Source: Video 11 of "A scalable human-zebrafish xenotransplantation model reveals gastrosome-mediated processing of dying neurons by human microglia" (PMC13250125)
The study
The authors make microglia-like cells from human induced pluripotent stem cells, inject them into the optic tectum of 2-day-old zebrafish embryos, and image them live to study how they deal with dying neurons.

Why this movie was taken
It is part of the tests of human cells carrying a CRISPR-made homozygous small deletion in TREM2, a gene known as a regulator of microglial phagocytosis. The transplanted TREM2-mutant cell, from a line with cytoplasmic GFP, is shown in blue. Apoptotic zebrafish neurons, marked by the reporter nbt:secA5-BFP, are shown in orange (yellowish in the frames). Single panel, spinning-disc microscope. The printed clock runs from 00:00:00 to 02:00:00; read as h:min:s, the 241 frames are about 30 s apart. A scale bar is drawn but its length is not given. The host genotype and embryo age are not stated for this movie; related experiments used irf8 mutants, which lack their own microglia, and slc37a2 mutants.

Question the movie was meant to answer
How does a TREM2-mutant human microglia-like cell behave over time in the living brain, in its shape, its movement and its relation to nearby apoptotic neurons?

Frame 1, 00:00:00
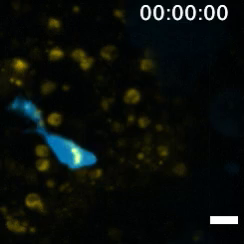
A human microglia-like cell lacking normal TREM2 sits in the zebrafish optic tectum among dying neurons. Developing brains overproduce neurons, and microglia normally clear those that die: they sense "find-me" and "eat-me" cues, extend processes, wrap the corpse and digest it in phagolysosomes. The secA5 reporter is a secreted annexin V that binds phosphatidylserine, a lipid dying cells expose on their surface, so it marks corpses ready to be eaten. TREM2 binds such lipids and, in other work, signals through DAP12 and SYK to the cytoskeleton. The movie asks how a cell moves, reaches out and deals with corpses without it.

The cell is now polarised, with a thick, blunt-ended body joined by a narrow neck to a second lobe, and has little fine branching. This shape suits a migrating or probing cell, but one frame cannot give a direction. Many rounded secA5-positive corpses and smaller fragments remain around it, several right beside the neck and body, apparently not enclosed. A bright, elongated secA5 signal overlaps the body, with fainter signal along the neck. It is probably material taken up earlier, which would mean uptake is not abolished, though autofluorescent lysosomes or debris above or below the cell could look similar.

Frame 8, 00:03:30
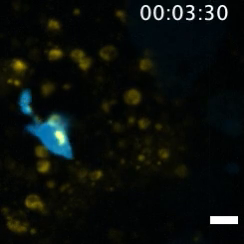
The TREM2-mutant cell moves its body toward the narrow neck, and it has reached the corpse beside it. The tail draws in and tapers while the body advances, probably as actomyosin contraction brings up the rear. The neck side leads this movement, but the neck is thinning to a faint thread and the far lobe is becoming compact, so that process may be emptying or drawing in rather than guiding the cell onward. A short new protrusion forms on the opposite flank from the corpse.

The body meets the corpse at about 2:00 to 2:30, and by 3:30 a hazy GFP-filled extension overlaps and borders it. This could be an early phagocytic cup, though a lamella passing above or below would look similar; enclosure is not yet shown. Contact and protrusion evidently do not need normal TREM2; other phosphatidylserine receptors, such as MERTK or AXL, might support them. The bright secA5 signal travels with the body, which strengthens the case that it is internal cargo.

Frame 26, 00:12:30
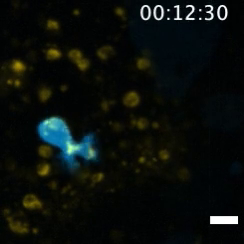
The TREM2-mutant cell draws in its old process and repolarises toward the opposite side. By 5:00 the far lobe has been drawn back, so the neck was a retractable process, and by 6:30 the cell is nearly round. A process extends between two small corpses by 8:00 and is gone by 11:00, leaving both behind, so proximity alone did not trigger uptake. A second, broader extension grows and forks by 12:30. Rho GTPase-controlled switching between actin protrusion and contraction probably drives this cycle.

The corpse met earlier now lies within the outline of the rounded body, its secA5 rim still traceable. It has shifted by only about a third of its own diameter, no more than a free corpse nearby, so the cell has covered or loosely cupped it; closure is not shown. The brighter cargo elongates into the new process, with signal at the fork and a branch tip, suggesting phagolysosomes carried by cytoplasmic flow or microtubule motors; the tip spot could be newly contacted debris. Two corpses just beneath the body remain uneaten.

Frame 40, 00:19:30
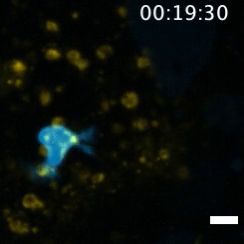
The TREM2-mutant cell is running two processes at once and shifting its mass into one of them. The forward branch stretches to a thread with a GFP-filled bulb by 15:00, while the other branch thickens as the body flows into it and reaches the lower of the two nearby corpses. By 19:30 hazy GFP surrounds that corpse, an early cup at most; the upper one, against the flank, remains unenclosed.

The secA5 spot in the bulb enters the thread by 17:00 and reaches its base by 19:30. This fits internal cargo returning to the body, probably by dynein transport or branch contraction, and makes loose debris less likely. In native zebrafish microglia, phagosomes formed at branch tips are also brought back to the soma (PMC9674339). Two fine prongs now fan out from the base.

As the body shifts, the corpse it had covered emerges at its trailing edge, nearly where it lay before contact. The cell has slid off it rather than carried it along, as expected of overlap or an unclosed cup, though release after uptake is possible.

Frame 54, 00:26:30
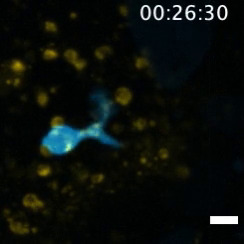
The TREM2-mutant cell gives up one corpse and puts its effort into reaching the other way. The lower process slides past the corpse it had overlapped, shrinks by 22:00 and is gone by 23:00, leaving that corpse intact and outside, so the possible early cup was abortive or merely passing contact. The cell can touch and let go; whether missing TREM2 makes contacts less productive needs a control cell.

As that process retracts, the forward branch lengthens and splits into a straight, tapering arm and a broader, hazy one. By 26:30 the broad arm passes beside a large corpse without enclosing it. The body rounds up but barely advances, so this is mainly probing, probably with cytoplasm redistributed by rear contraction.

The secA5 spot at the branch base moves outward again, with puncta gathering at the fork. Its earlier return was therefore not one-way delivery to the soma; bidirectional transport or cytoplasmic flow fits better. Two corpses still abut the body, apparently uneaten.

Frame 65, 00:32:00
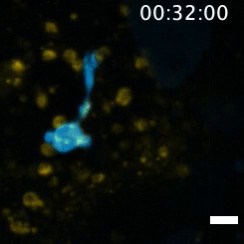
The TREM2-mutant cell puts most of its reach into one long branch, aimed at a more distant group of corpses while it ignores nearer ones. The straight arm is nearly withdrawn by 27:30, and the broad arm becomes a restless, ruffling lamella that passes the large corpse without taking it. The arm's fringes close around a secA5-negative gap by 30:00, then narrow into a forked tip that touches another corpse by 32:00. The loop was probably a transient actin-driven fold or cup, perhaps macropinocytic, since no labelled cargo is visible in it. This contact is not yet uptake.

The branch thins to a thread around a swelling that holds secA5 signal, probably phagosomal cargo widening a narrow process. Meanwhile the body shifts only slightly forward and, between 31:00 and 32:00, pushes out two blunt lobes, one between the two abutting corpses and one on the forward side, with secA5 signal entering the latter. Fast protrusion is therefore intact, but both adjacent corpses stay outside.

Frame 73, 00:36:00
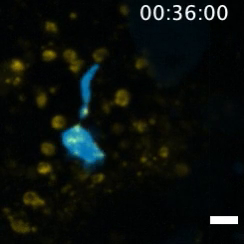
The TREM2-mutant cell changes front again: its body moves away from the long branch and into the lobe on its forward flank. That lobe spreads into a thin, hazy lamella by 33:30, and the body flows into it by 35:30 while the lobe between the two abutting corpses is withdrawn. This sequence suggests actin-driven protrusion followed by contraction of the opposite side. Both corpses are left behind, round and intact, so prolonged contact did not end in uptake.

The long branch forks toward corpses on either side at 34:00, keeps one prong, then draws back from its target by 36:00 without taking it. Its link to the body is now barely detectable, probably a very thin or out-of-focus tether, with no proof of severing. The secA5 signal condenses in the swelling there, while other puncta accompany the new lobe, consistent with cargo moving with cytoplasm, though motor transport could contribute.

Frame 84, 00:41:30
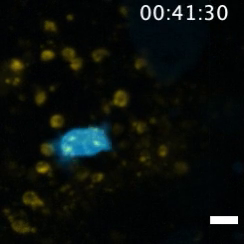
The TREM2-mutant cell takes back its long branch and gathers into a compact body, then starts probing again. Between 36:00 and 38:00 the branch shortens and swells into an oval still joined by a thin neck, and by 39:00 only a stub remains. This confirms that the faint link was a continuous tether, not a severed fragment. The swelling suggests that cortical actomyosin contraction shortened the branch faster than its cytoplasm could drain through the neck. The branch's secA5 signal disappears into the body with it, so its cargo was probably recovered, not shed.

The forward lobe also recedes by 38:00, but not before it has carried the body: its centre now lies about a third of a cell diameter further from the corpses than at 32:00. The cell then elongates across its former axis, with short prongs on one side and, on the other, a hazy lamella that borders one of the corpses it had left. SecA5 puncta spread toward both ends. That corpse remains round and unenclosed, so this is renewed contact without demonstrated uptake.

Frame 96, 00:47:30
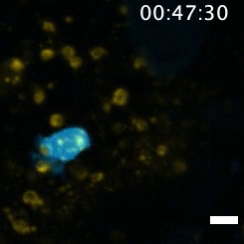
The TREM2-mutant cell moves onto the corpse it was bordering and builds its most convincing phagocytic cup so far. It first pushes a lobe sideways, past the two corpses at this end, while its opposite end draws in by 44:30. That lobe shrinks by 45:30 as a new protrusion grows along one side of the nearer corpse. By 47:30, GFP-filled cytoplasm borders this corpse on most sides, and thin, hazy extensions reach around the second.

Branched actin probably drives the cup, while rear contraction brings the body forward. The corpse barely moves, so the cell has advanced over it rather than pulled it in. Normal TREM2 is evidently not essential for starting a cup-like wrap, but closure is unproven: an earlier overlap came undone, and cytoplasm above or below could look the same.

Older secA5 puncta gather into a brighter cluster at the opposite end, probably phagolysosomes clustering or fusing, though overlap in depth could contribute.

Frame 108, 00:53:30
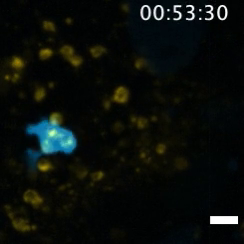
The TREM2-mutant cell spreads over the cupped corpse, then shifts its front toward another corpse without carrying the first along. GFP-filled cytoplasm closes over the corpse from 48:30, leaving only a thin secA5 rim at the cell edge by 50:30 and a paler sphere inside the outline afterwards. This looks like uptake, but the sphere stays where the corpse lay while the centre of the body moves by nearly a corpse diameter, so the cell is probably lying over it or holding it in an unclosed cup.

The extensions around the second corpse draw back by 52:00, but a fresh hazy process reaches along its flank by 53:30, still without enclosing it. Meanwhile a faint lamella spreads on the other flank from 49:30, and by 53:30 cytoplasm fills it as a blunt arm while the opposite end retracts. The body also overlaps the edge of the corpse there, renewing contact without enclosing it. The bright secA5 cluster moves from the retracting end toward this new side, fitting phagolysosomes carried by contraction-driven flow, perhaps with motor transport.

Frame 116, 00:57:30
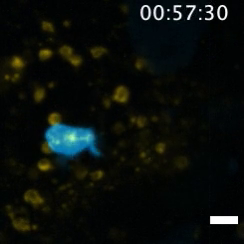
The TREM2-mutant cell reverses its front and leaves behind the corpse it had covered. The blunt arm is drawn back by 55:00, while a new protrusion on the opposite side starts at about 54:00, becomes an arm by 55:30 and widens as the body flows into it. As the rear moves forward, the covered corpse emerges at the trailing edge, round and at its old place. It was therefore overlapped or incompletely cupped, though release after uptake is possible.

Two other contacts end the same way. GFP-filled cytoplasm extends over and past the corpse on the flank by 55:30, then withdraws by 57:00, leaving it round and outside. The process beside the second corpse stretches past it at 54:30 and is pulled in by 56:00. Rear contraction may be pulling contacts apart before cups close; whether this reflects missing TREM2 needs a control.

Older secA5 puncta instead travel with the cell and line up into the new arm, as expected of internal phagolysosomes. By 57:30 the front narrows to a fine prong.

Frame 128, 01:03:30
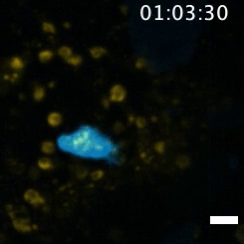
The TREM2-mutant cell now keeps one direction for several minutes and crawls off the corpses behind it. It first probes both ways: the front prong lengthens and a hazy process reaches out between corpses from the rear flank at 58:30, but the latter is nearly gone by 59:30. By 1:00:30 the prong is absorbed into a broad, blunt front, as if cytoplasm were flowing in. A ruffling lamella then leads while the rear draws in and tapers, probably by actin protrusion coupled to actomyosin contraction.

As the rear clears them, both corpses it touched appear whole and round, almost in place. This supports overlap or incomplete cupping rather than engulfment. Motility is therefore intact, and detachment is clean.

The older secA5 puncta scatter through the body around 1:00:30, then gather mainly in its middle and a flank bulge, still advancing with the cell as internal cargo should. Faint secA5 specks at the hazy front could be peripheral cargo or newly touched debris.

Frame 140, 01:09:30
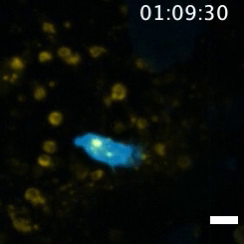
The TREM2-mutant cell sustains its run in one direction, travelling like a polarised migrating cell with a lamella ahead and a narrowing rear. A thin forward prong at 1:04:30 is replaced by a broad, faint lamella by 1:05:30, and the body follows steadily, its rear advancing about a quarter of a cell length in six minutes. Actin protrusion with rear contraction probably drives this, so loss of normal TREM2 does not prevent persistent movement. The corpses behind stay whole and in place.

The older secA5 signal condenses from a scattered patch into one bright cluster in the rear half, with smaller puncta ahead. Because it advances with the cell, it is very probably internal: phagolysosomes gathering, perhaps near the microtubule-organising centre, and possibly fusing, though stacking in depth could also brighten it.

By 1:09:30 the hazy front reaches small secA5-positive debris that already lay in its path. This is new contact, not yet uptake.

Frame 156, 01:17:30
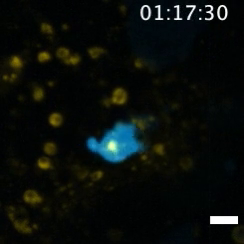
The TREM2-mutant cell turns rather than reverses, steering its front sideways toward another group of corpses while its rear keeps following. Small prongs appear on the forward flank by 1:11:00, and a hazy lamella there widens as the original front loses ground. A brief prong toward a corpse straight ahead is seen at 1:13:30; by 1:17:30 cytoplasm fills a broad lobe on the new side. The rear narrows into a knob on a short neck, like the uropod of a migrating leukocyte, suggesting actomyosin contraction behind a redirected actin front.

The debris contacted earlier stays outside. Prongs instead rise around a faint secA5 corpse by 1:16:00, and the lobe then covers it, while thin GFP haze reaches a neighbouring cluster. This may be a cup, but similar coverings came undone, so uptake needs the corpse to move with the cell.

The bright secA5 cluster advances with the body, and the separate puncta ahead become indistinct, perhaps through phagolysosome clustering or fusion, or by leaving focus.

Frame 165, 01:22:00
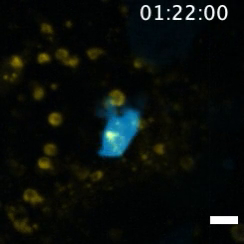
The TREM2-mutant cell completes its turn and reaches out to a large corpse with a forked process. The former forward corner and its haze are withdrawn by 1:20:00 as a faint lamella appears on the side facing this corpse. The body then lengthens along the new axis, and the rear knob shrinks until it is absorbed by 1:22:00, consistent with actin-driven protrusion and rear contraction. By then one hazy arm overlaps the small secA5 fragment beside the corpse and borders its flank, while a fainter arm rises on the other side. This may be an early cup, but most of the corpse is uncovered and it has not been drawn in.

The neighbouring debris stays at the cell's edge, without clear uptake.

The bright secA5 cluster stretches along the new axis and breaks into patches from 1:19:00, then partly regathers by 1:22:00. This favours clustered phagolysosomes over complete fusion, with cytoplasmic flow or motor transport spreading them.

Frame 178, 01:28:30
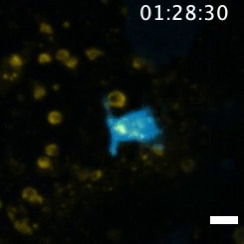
The TREM2-mutant cell withdraws from the large corpse and turns its front to one side, so its turn toward that corpse was another temporary commitment. The arm fills with cytoplasm and overlaps the corpse's edge by 1:24:00, then slips to its flank and thins to a faint prong by 1:28:30. The corpse stays round and almost in place, its secA5 rim now clear around a darker centre, as expected for a surface lipid label on an unenclosed corpse.

As the arm shrinks, the opposite forward corner grows behind a hazy lamella from 1:26:30 into a broad front. The rear corner narrows to a knob by 1:25:00 and then a thin tail, probably a still-adherent retraction process. Competition between actin fronts could explain the switch.

The body covers the neighbouring debris, without proof of uptake, and faint GFP touches another corpse by 1:28:30. The brightest older secA5 cluster remains toward the rear, while puncta string out toward the new front, probably carried by flow or motors.

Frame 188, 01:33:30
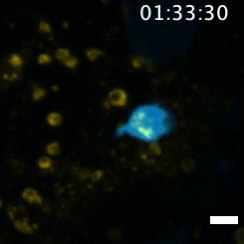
The TREM2-mutant cell advances away from the large corpse and builds a ring-shaped protrusion at its new front. Its prong beside that corpse thins and is gone by 1:31:00, exposing the small secA5 fragment there still in place, so the earlier overlap was not uptake. The old tail shortens, and the rear tapers into one short process as the body becomes rounder, probably through actomyosin contraction. The corpse touched at the other flank is also left outside.

Two forward prongs at 1:31:00 give way to a faint GFP loop around a secA5-negative space by 1:32:00. By 1:33:30 the loop is smaller and hazily filled, through closure, collapse or advancing cytoplasm. It resembles the loop at 30:00: an actin-driven ruffle or macropinocytic cup, or a wrap around an unlabelled cell.

The older secA5 cluster stretches into an arc, then separates into two patches by 1:33:30, again favouring mobile, clustered phagolysosomes over one fused compartment.

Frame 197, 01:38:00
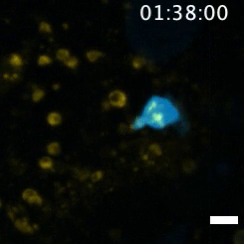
The TREM2-mutant cell keeps moving away from the corpses while testing new fronts, one of which it soon abandons. The space left by the forward loop is filled or lost as the leading edge smooths by 1:36:00, with no labelled cargo appearing there. A thin prong then rises from the flank by 1:35:00, with a faint lamella spanning its base. Cytoplasm broadens the base by 1:36:30, but the prong shortens and is gone by 1:38:00, as hazy GFP spreads from the opposite forward corner. Local actin assembly followed by cortical contraction probably drives this switch.

The rear process is drawn along as a short, thick tail that lies over the debris the body covered earlier. The weak secA5 signal in this tail stays put as the cell advances, and debris starts to show at the tail's tip, so the signal is probably external material under or over the tail, not cargo. The corpse touched at the other flank is now clearly separate and intact, and the large corpse is unmoved.

In the body, one older secA5 patch stretches into a streak and the other becomes compact; both travel with the cell, as mobile phagolysosomes should.

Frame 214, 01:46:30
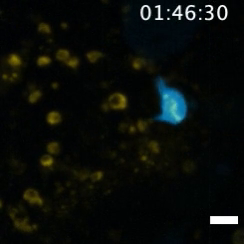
The TREM2-mutant cell swaps fronts again and pulls off the debris under its tail, leaving it uneaten. The haze at the forward corner sharpens into a prong by 1:39:30 but is gone by 1:41:00, when a faint lamella appears on the adjacent flank. This becomes a hooked prong by 1:43:30, then a straighter process whose base fills with cytoplasm by 1:46:30. The body lengthens toward it, probably as actin assembly favours this front while the others contract. It has not reached a corpse.

The thick tail thins to a fine, probably adherent process. As it withdraws, the secA5 spot it had covered is exposed beside the other debris, unmoved, which supports overlap rather than uptake or shed cargo.

The two internal secA5 patches stay distinct until about 1:43:30, then string out along the new cell axis, as expected of mobile phagolysosomes carried by cytoplasmic flow or motors. The GFP outline shrinks by about a fifth during this interval and is now some 40% smaller than at 1:28:30. A cell does not lose volume this fast, so it is probably rising, sinking or lengthening out of the imaged depth.

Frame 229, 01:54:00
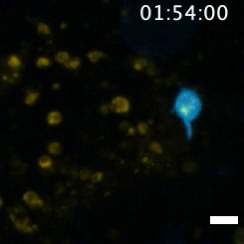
The TREM2-mutant cell makes one more reach toward a corpse, lets go, and rounds up with a single new process pointing elsewhere. By 1:48:00 its forward process has become a thin neck with a hazy, branched tip, reaching the faint secA5 material beside a corpse. The tip gathers into a bulb by 1:50:00, then is drawn back into the body by 1:51:30, leaving the corpse and that material outside.

As it retracts, the opposite flank sharpens and the body shifts further from the corpses. A thin process appears by 1:51:30 and lengthens by 1:54:00, while a faint lamella at the other end comes and goes. The old tail shrinks to a small spike. Renewed cortical contraction probably rounds the body while actin assembly is confined to this process. Rounding alone does not explain how small it looks: its outline is about a third smaller than when it was round at 6:30, so part of the cell probably lies outside the imaged depth.

The strung-out secA5 signal gathers into a compact cluster near the new process's base, consistent with phagolysosomes reclustering, although rounding could also stack them in depth.

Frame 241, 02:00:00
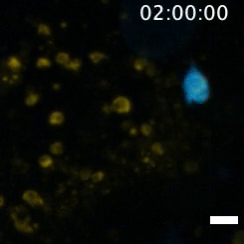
The TREM2-mutant cell reverses once more, pulling in its single process and moving about half a body length the opposite way, further from the corpses. The process thickens and shortens from 1:55:00 and is a mere taper by 1:57:00, while a faint lamella on the opposite side becomes a pointed front that the body follows. The flank spike is absorbed by 1:58:00, and a rounded rear lobe shrinks to a stub by 2:00:00. Actin assembly ahead and actomyosin contraction behind probably drive this.

The secA5 cluster shifts to one flank and fades from 1:55:00; by 1:58:00 almost nothing stands out from the cytoplasm. The average signal across the cell falls too, so dispersal alone cannot explain it. As the GFP outline is now about half its starting area, the cargo has probably left the imaged depth; digestion or quenching is possible but not shown.

Over two hours, this cell protrudes, migrates and touches corpses repeatedly, yet no new uptake is convincingly shown, and the corpses it left remain. That could mean inefficient cup closure, but abandoned attempts are not peculiar to it: unmodified human cells in the same study also touch corpses and let go, and native zebrafish microglia abort about 40% of their cups (PMC9674339). One cell cannot assign its behaviour to TREM2 loss, and its older cargo suggests some earlier uptake.

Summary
Microglia clear dying neurons by sensing them, extending actin-driven processes, closing a phagocytic cup and digesting the corpse. SecA5 marks the phosphatidylserine that corpses expose. This TREM2-mutant human cell performs the early steps but repeatedly lets go.

In the first hour it stays among corpses, withdraws its initial neck, and sends out and retracts a long branch (0:15–0:39); its body wanders about three cell diameters but ends near its starting point. It covers one corpse at 0:03:30 and another, in a cup-like wrap, at 0:47–0:53. Both reappear behind it, almost in place (by 0:19:30 and 0:57:30). From about 0:57:30 it migrates more steadily, ending over three cell diameters away. It turns, partly borders a large corpse (1:22–1:28:30), leaves it intact, makes a last reach (1:48–1:51:30) and ends outside the main corpse field. Its outline halves between 1:28 and 2:00, probably because part of the cell leaves the imaged depth.

Actin protrusion at changing fronts, with actomyosin contraction behind, probably drives these movements. SecA5-positive cargo, present from the start, travels with the cell, probably in phagolysosomes.

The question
The cell keeps up active surveillance throughout. It alternates between branched (0:32), blunt (0:57:30), angular (1:28:30) and rounded (1:54) shapes. Motility without normal TREM2 agrees with culture work, where unstimulated TREM2-knockout and control human microglia moved alike (PMC8906810). It touches, borders or covers many corpses, yet I saw no convincing new engulfment: covered corpses did not move with the cell and were still there at 2:00.

The movie answers clearly for shape and movement, and partly for corpse handling, because cups and overlap in depth look alike and small uptake could be missed. The internal secA5 signal at 0:00 suggests some earlier uptake. There is no control within this movie. In companion movies, unmodified cells also make contacts for over an hour without uptake, and one wraps and releases a corpse twice before drawing it in; when uptake succeeds, the corpse travels toward the cell body. Native zebrafish microglia abort about 40% of cups (PMC9674339). Letting go is therefore not itself a mutant trait, and this one cell cannot show whether TREM2 loss makes it more frequent.

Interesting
1. Contacts are often lost as the cell switches front (0:23, 0:57:30, 1:28:30). Competition between protrusions, or rear contraction, may undo cups before closure. The association is clear, the cause uncertain; in native microglia, centrosome entry into a branch predicts successful uptake (PMC9674339). Test: image F-actin, myosin and the centrosome in three dimensions in mutant and control cells, then mildly inhibit contraction.

2. Internal secA5 cargo moves both ways along a branch (0:17–0:26) and repeatedly clusters and spreads. This suggests mobile, incompletely fused phagolysosomes. In a companion movie of an unmodified cell, engulfed material instead converged into one compact mass within about an hour; one cell of each is only a hint. The fading after 1:55 says little about digestion, since the cell's outline was shrinking too. Test: track lysosomal and pH reporters through the full depth in both genotypes, and disrupt microtubules.

3. GFP-filled loops surround secA5-negative spaces (0:30, 1:32). They could be macropinocytic cups, or wraps around living cells or unlabelled corpses. The loops are visible but their function is speculative. Test: add a fluid-phase dye and a label for neuronal membranes, and compare loop frequency in control cells.

